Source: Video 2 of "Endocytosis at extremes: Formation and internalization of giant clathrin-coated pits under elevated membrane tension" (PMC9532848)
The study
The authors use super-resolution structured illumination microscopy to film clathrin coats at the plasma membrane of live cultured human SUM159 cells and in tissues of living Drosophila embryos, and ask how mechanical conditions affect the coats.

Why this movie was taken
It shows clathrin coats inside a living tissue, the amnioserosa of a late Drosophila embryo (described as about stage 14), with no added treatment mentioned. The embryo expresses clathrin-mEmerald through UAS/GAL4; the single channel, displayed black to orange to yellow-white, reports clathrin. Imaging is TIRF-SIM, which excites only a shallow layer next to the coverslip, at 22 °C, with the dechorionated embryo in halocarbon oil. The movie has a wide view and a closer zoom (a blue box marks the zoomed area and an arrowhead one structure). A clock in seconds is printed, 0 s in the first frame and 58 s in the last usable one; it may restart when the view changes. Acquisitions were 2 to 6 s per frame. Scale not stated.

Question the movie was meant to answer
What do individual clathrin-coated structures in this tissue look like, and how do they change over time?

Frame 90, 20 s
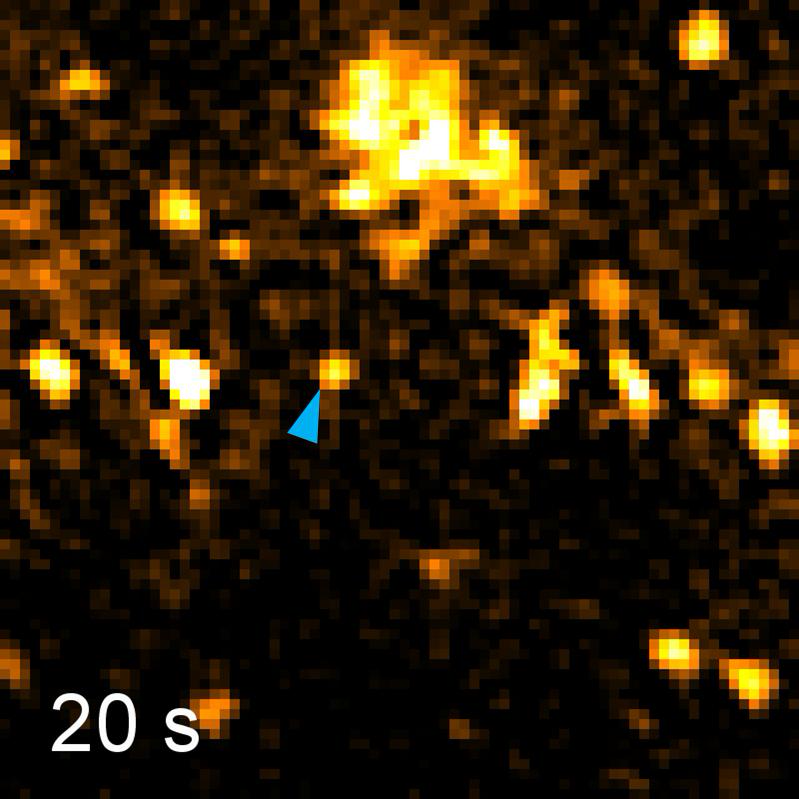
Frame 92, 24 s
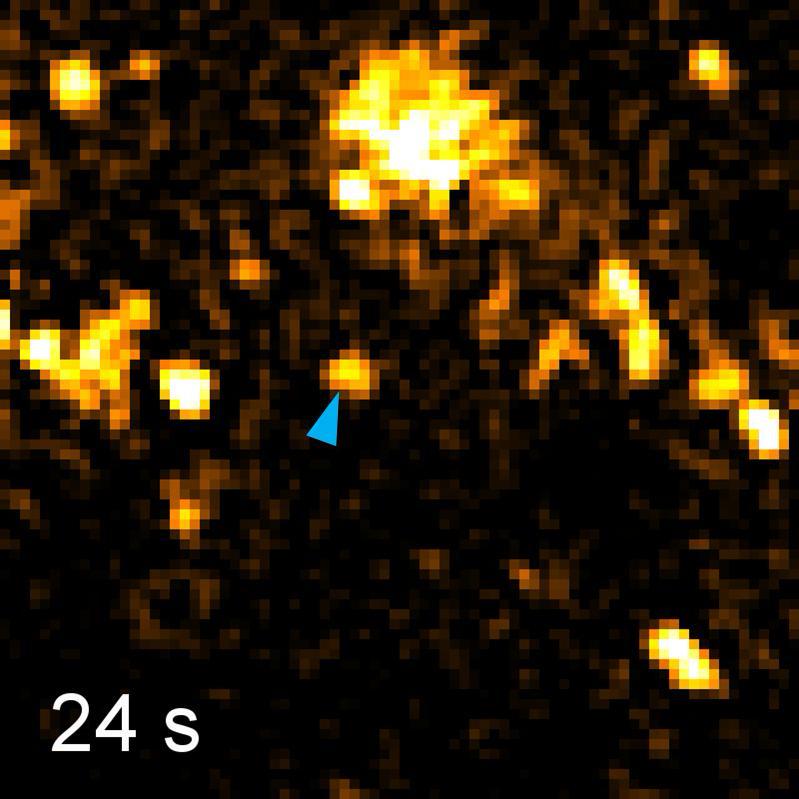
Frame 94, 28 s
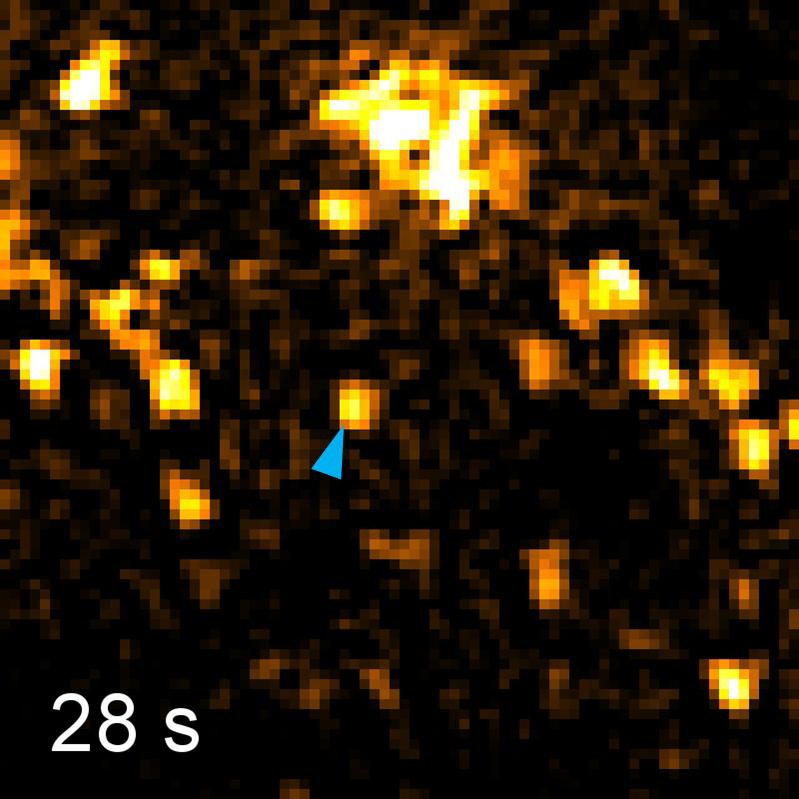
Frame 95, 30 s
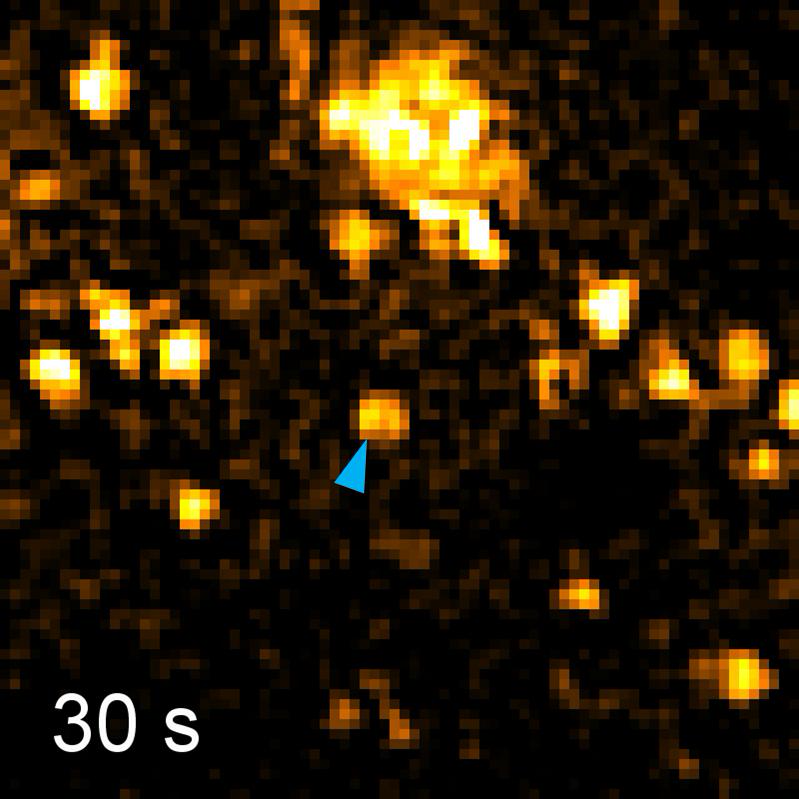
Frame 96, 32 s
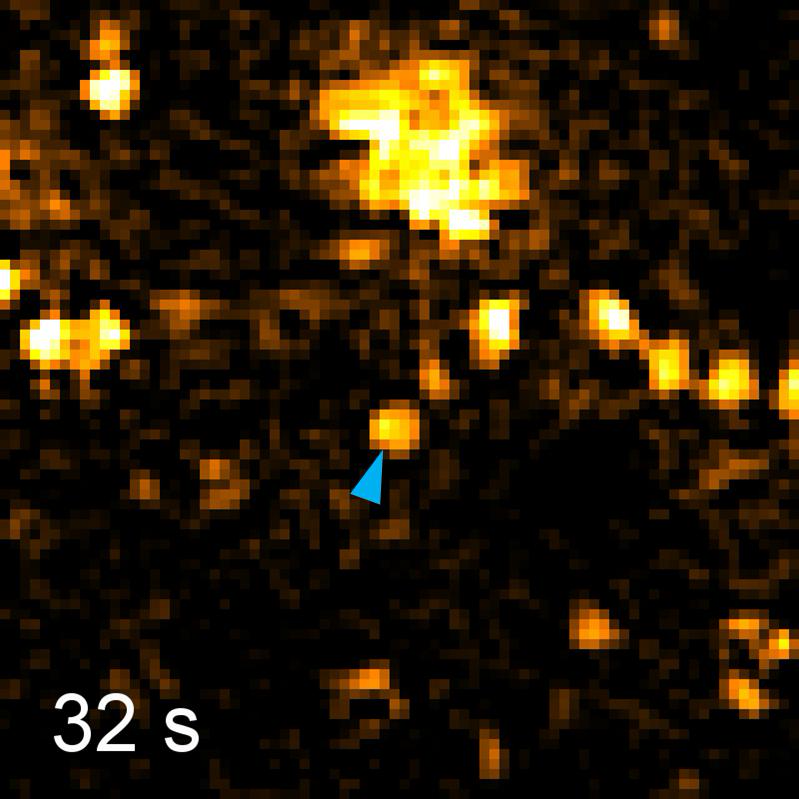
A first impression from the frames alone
The growing coat travels steadily by several of its own widths while the large body barely follows. Seen: from about 20 to 48 s the coat moves in nearly one direction by roughly three of its widths, judged by eye from the sheets. The large body shifts far less, and the spot on the flank toward the second ring shows little matching motion before its identity is lost. The second ring also moves the same way from 42 to 50 s. Known: pits in cultured cells usually diffuse little while they assemble. Inference: the plasma membrane or cortex may flow over a deeper, anchored compartment, or the structure may be a mobile clathrin-bearing endosome. The latter would weaken the reading of its time course as an ordinary pit.

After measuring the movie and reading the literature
A clathrin coat drifts across fly embryo tissue
In one film of a living fly embryo tissue, a forming clathrin coat slid about three of its own widths in half a minute while the large clathrin body beside it barely moved; a few other small spots in the film went as far, and what moves them is unknown.

Two limits come first. There is one clathrin channel, so neither the membrane that carries the coat nor the cause of its motion can be tested. And the growing coat is a single case in one embryo.

The reader's observation holds. The zoom is a fixed crop of the wide view at matching times in 30 of 30 time points, so the surroundings can be tracked. The marked coat forms one continuous track from 16 to 48 s. Between 20 and 48 s it moves 19 px, about 3.4 mature widths. The large body beside it moves under 3 px, and whole-field drift is under 1 px. The flank spot and second ring were not measured separately.

The coat is fast but not unique: it ranks 13 of 480 tracks lasting at least 28 s, and 18 of 480 reach 18 px. Scrambled frames gave only one track of that length, and it did not move that far; this does not rule out swaps between close neighbours.

Is it carried by flow? Nearby spots share 2-4 px of its 18 px in x and none of its 6 px in y, and motions of neighbours correlate weakly. Against this, a correlation window that includes the coat gave a larger shift, 7.4 and 3.7 px, and only one to seven tracked neighbours lay within 30 px. A narrow flow is therefore possible. The steadiness of this body does not generalise: 8 of 21 bright bodies move 5 to 10 px in a typical 28 s, and by the measure used for the spots bodies and spots are alike. That a deeper, anchored compartment is involved is untested.

Is it a pit? Gradual brightening, a pit-sized ring and loss favour one. Its mobility counts against it by the practice of PMC2731173, which set aside very mobile clusters as endosomal. Anyone using this event as a textbook pit should know it moves.

Spots in the epidermis (Video 3) moved less: 0 of 6,876 displacements over 24 s reached 12 px, against 7.1% of 846 here. With one movie per tissue and an uncertain scale, that is only a lead. Videos 1 and 4 were not tracked.

The source paper shows the moving coat in the video but does not report its lateral motion; Figure 4 and the supplement do not plot it. A later review says mobility needs single-particle tracking. What is new is one displacement measurement against neighbours; related papers by this group remain unread. I judge it real, modest, and of unknown cause.

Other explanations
1. Membrane or cortical flow over an anchored body (about 20%). For: neighbours within 50 px drift the same way in x (95% range 1.8-6.7 px), the 80-px window shift, and the steady neighbouring body. Against: neighbour shift several-fold too small and not matching in y. A flow narrower than about 25 px is not excluded; the body's depth is unknown.
2. Mobile endosome or other clathrin carrier (about 15%; overlaps with the best explanation, which leaves the carrier open). For: PMC2731173 treats highly mobile clathrin clusters as endosomal. Against: it brightens gradually, forms a pit-sized ring and vanishes, like a pit. Needs AP2 and Rab markers: not testable.
3. Several structures linked by mistake (about 5%). Against: small steps, unbroken track, agreement with the authors' arrowhead. A swap at 34-44 s is possible; the scrambled-frame control tests chance linking, not swaps between close neighbours.
4. Drift, moving crop or splicing (under 1%): excluded.

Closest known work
Nearest opened: PMC2731173 (passages only). Same: clathrin spots differ in mobility, and very mobile ones are set aside as endosomal. Differs: cultured cells; axial displacement measured, no lateral trajectories in tissue in the passages read.
PMC13341464 (passages only): review of growth rates in Drosophila amnioserosa; names tissue motion as a difficulty and says mobility needs single-particle tracking. Same tissue; no lateral displacement in the passages read.
PMC9532848 (source, opened): same movie, lateral motion not reported.
What is left as new: a lateral displacement measurement for one assembling coat, set against its neighbours, in one amnioserosa movie.
Seven searches gave no closer title. PMC4648588 was seen only as an abstract (receptors immobile in pits). Willy 2017 and 2021 and Ferguson 2016, cited by the above, were not opened, so prior reporting there is not excluded.

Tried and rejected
Moving crop, drift and repeated frames as causes. Wrong first crop scale, 94-100 px; 80 px matched exactly. A drift script failed on a library argument and was replaced. A low-threshold Video 3 comparison picked up background pattern and was repeated at stricter thresholds. A general claim that large bodies are steadier than small spots was dropped: 8 of 21 bodies move, and best-window medians are alike.

